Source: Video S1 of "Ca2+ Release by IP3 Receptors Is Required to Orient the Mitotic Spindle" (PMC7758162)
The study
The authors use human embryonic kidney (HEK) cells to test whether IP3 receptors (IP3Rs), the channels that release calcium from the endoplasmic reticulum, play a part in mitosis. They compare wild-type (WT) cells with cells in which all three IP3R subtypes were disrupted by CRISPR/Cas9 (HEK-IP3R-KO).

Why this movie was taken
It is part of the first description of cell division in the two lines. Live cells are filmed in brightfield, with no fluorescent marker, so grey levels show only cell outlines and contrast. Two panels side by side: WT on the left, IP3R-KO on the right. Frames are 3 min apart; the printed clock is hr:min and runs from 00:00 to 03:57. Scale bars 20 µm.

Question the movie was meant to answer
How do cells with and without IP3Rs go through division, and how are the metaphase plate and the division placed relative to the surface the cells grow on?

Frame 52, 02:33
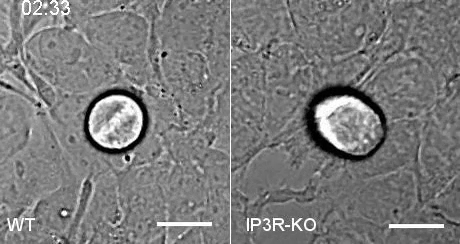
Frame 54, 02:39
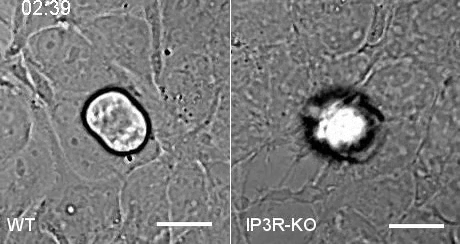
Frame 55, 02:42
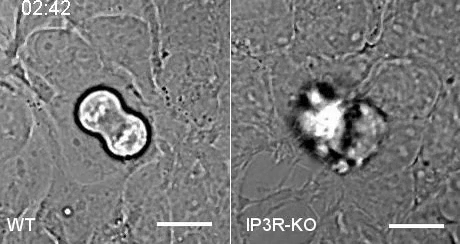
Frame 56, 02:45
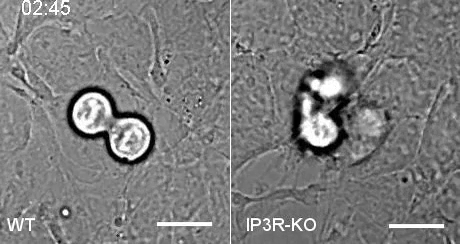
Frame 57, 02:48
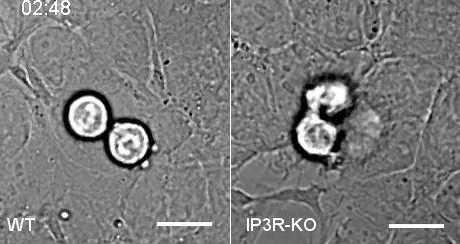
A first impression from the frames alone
One flat lobe and two refractile bodies: the two raised bodies together would hold about half the parent's volume. The KO cell yields a low lobe that respreads early, plus two tall bodies joined along one margin. Rough widths across the dark rims at 02:48-02:54 are about 16-19 µm each, against about 27 µm for the parent. If all are round, the two bodies together hold about half the parent. That fits an oblique two-way division whose raised daughter is then pinched in two. It also fits a tripolar division with unequal products. A secondary constriction of one daughter would be the less familiar event. Defocus, blebs and overlap make the volumes approximate.

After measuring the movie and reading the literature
Showcase "tilted" division seems to make three bodies
In the one filmed cell without IP3 receptors that the paper shows as dividing in two at a tilt, the parent has about twice the volume of the one normal cell beside it and gives three bodies, probably a three-way division, although no DNA marker was used to prove it.

What cannot be tested comes first. This is one unlabelled KO cell; chromatin masses, poles and midbodies cannot be counted, and the frames in which furrows form (54-55) are blebbing and defocused. A three-armed plate, expected for a three-pole spindle, was looked for and not seen.

The reader's observation itself holds. In 1 of 1 KO division the cell elongates at 02:33 and by 02:45-02:48 is a low lobe that flattens at once plus two raised bodies joined by an isthmus. The 1 WT division beside it gives two daughters.

The WT cell checks the size measure: its daughters sum to the parent within 0-8%. The KO parent is 10,600-11,000 µm3, about twice WT. The lower raised body is 2,900-3,900 µm3; the upper, measured best once isolated, is 2,100-3,230 by two methods. Together they hold 47-67% of the parent, and up to 70% in overlapped fits, so "about half" is loose. This range cannot by itself tell a three-way split from a two-way split with one half cut again.

What happens next says more. The flat lobe and the last body both return to interphase contrast and both show a bright granular disc like that of 4 of 4 WT daughter discs. The last body is therefore unlikely to be a bleb. The lower body is the weak link: its rim fades most of the way, not fully, beneath the last body, and its disc is not distinct. Whether it later re-fuses with a neighbour is open.

I judge an unequal three-way division of an oversized, possibly polyploid, cell the best explanation (about 70%). The short delay after the first furrow and the unusual size support it. In Video S2 the one well-rounded KO cell is about 22 µm, like its WT, against 27 µm here. Polyploidy, three poles and any causal role of IP3R loss are untested.

The source paper already reports more multipolar spindles (about 21% against 7%) and multinucleate KO cells, and HEK293 cells are known to divide multipolarly. What remains new is narrow: the cell used in Fig. S1D and Video S1 for a two-way tilted division, where one daughter is said to be expelled, forms three bodies, and none is seen leaving. Fig. S1D stops at the equivalent of frame 53, before this shows. It does not touch the spindle-angle data, which concern bipolar spindles. None of 3 cells in Video S2 repeats it. H2B and centrosome markers in z-stacks would settle it.

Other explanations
1) Oblique two-way division, then the raised daughter pinched in two (about 12%). For: one furrow in frame 53, single plate band, isthmus between the raised pair, sum near half at frame 58. Against: short interval; last body has a nucleus-like disc; sums of 56-70% in frames 57-59 exceed half, though overlap inflates them.
2) Third body is a large bleb or anucleate fragment (about 9%; the lower body is the weaker-evidenced one for a nucleus). For: heavy blebbing, also in WT frames 58-60; no DNA marker; lower-body disc only 89th percentile. Against: the last body is 16-18 µm, persists about 30 min, then spreads with a bright granular disc; the lower body in frame 57 shows dark figures like those in WT daughters (by eye).
3) Third body is a neighbour or floater (about 5%). For: a floater enters the corner at frame 61. Against: it rises from the parent outline and is bridged to the lower body in frames 56-57.
4) Three products, but the lower one later re-fuses with the flat lobe or the last body. Compatible with the three-way reading; not excluded, since its boundary is lost after frame 61. Full fusion of the raised pair into the remaining sphere is argued against by its 2,100-3,230 µm3.
5) Optical artefact or other (about 4%): WT calibration is good, but n = 1 and the upper body is out of focus.

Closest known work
PMC7758162 (source, opened): multipolar spindles and multinucleate cells in this KO line. Nearest. What is left as new is only that the published example of a two-way tilted division itself yields three bodies.
PMC2289843 (opened, passages): HEK293 has 1% multipolar mitoses, filmed with H2B-GFP, with unequal chromosome sharing. Same cell type; no IP3R loss, chromatin seen rather than inferred.
PMC3208627 (opened, passages): tripolar mitoses of tetraploid cells filmed live. Same proposed route; other cells, p53 loss.
PMC3382600 (opened, passages): brightfield three-daughter divisions of confined HeLa, unequal, viable, sometimes re-fusing. Same appearance; other cause.
PMC6721694, PMC4891019: abstracts only; polyploidy or failed cytokinesis leading to multipolar division.

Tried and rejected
Fill-hole segmentation failed on the overlapping KO bodies; partial-arc circle fits were used. Upper-body fits in frames 57 and 59 are unreliable and larger than the reading prefers; they are reported, not dropped. The area method on the last body gave somewhat larger and more scattered volumes than circle fits. A Y-shaped plate was sought and not found. A disc test for the lower body was weak (89th percentile) and a second patch in the flat lobe was not distinct (84th). My first by-eye S2 sizes were replaced by hand-placed circles, of which only two cells were round enough. Search for IP3R loss with multipolar division found no other relevant paper.

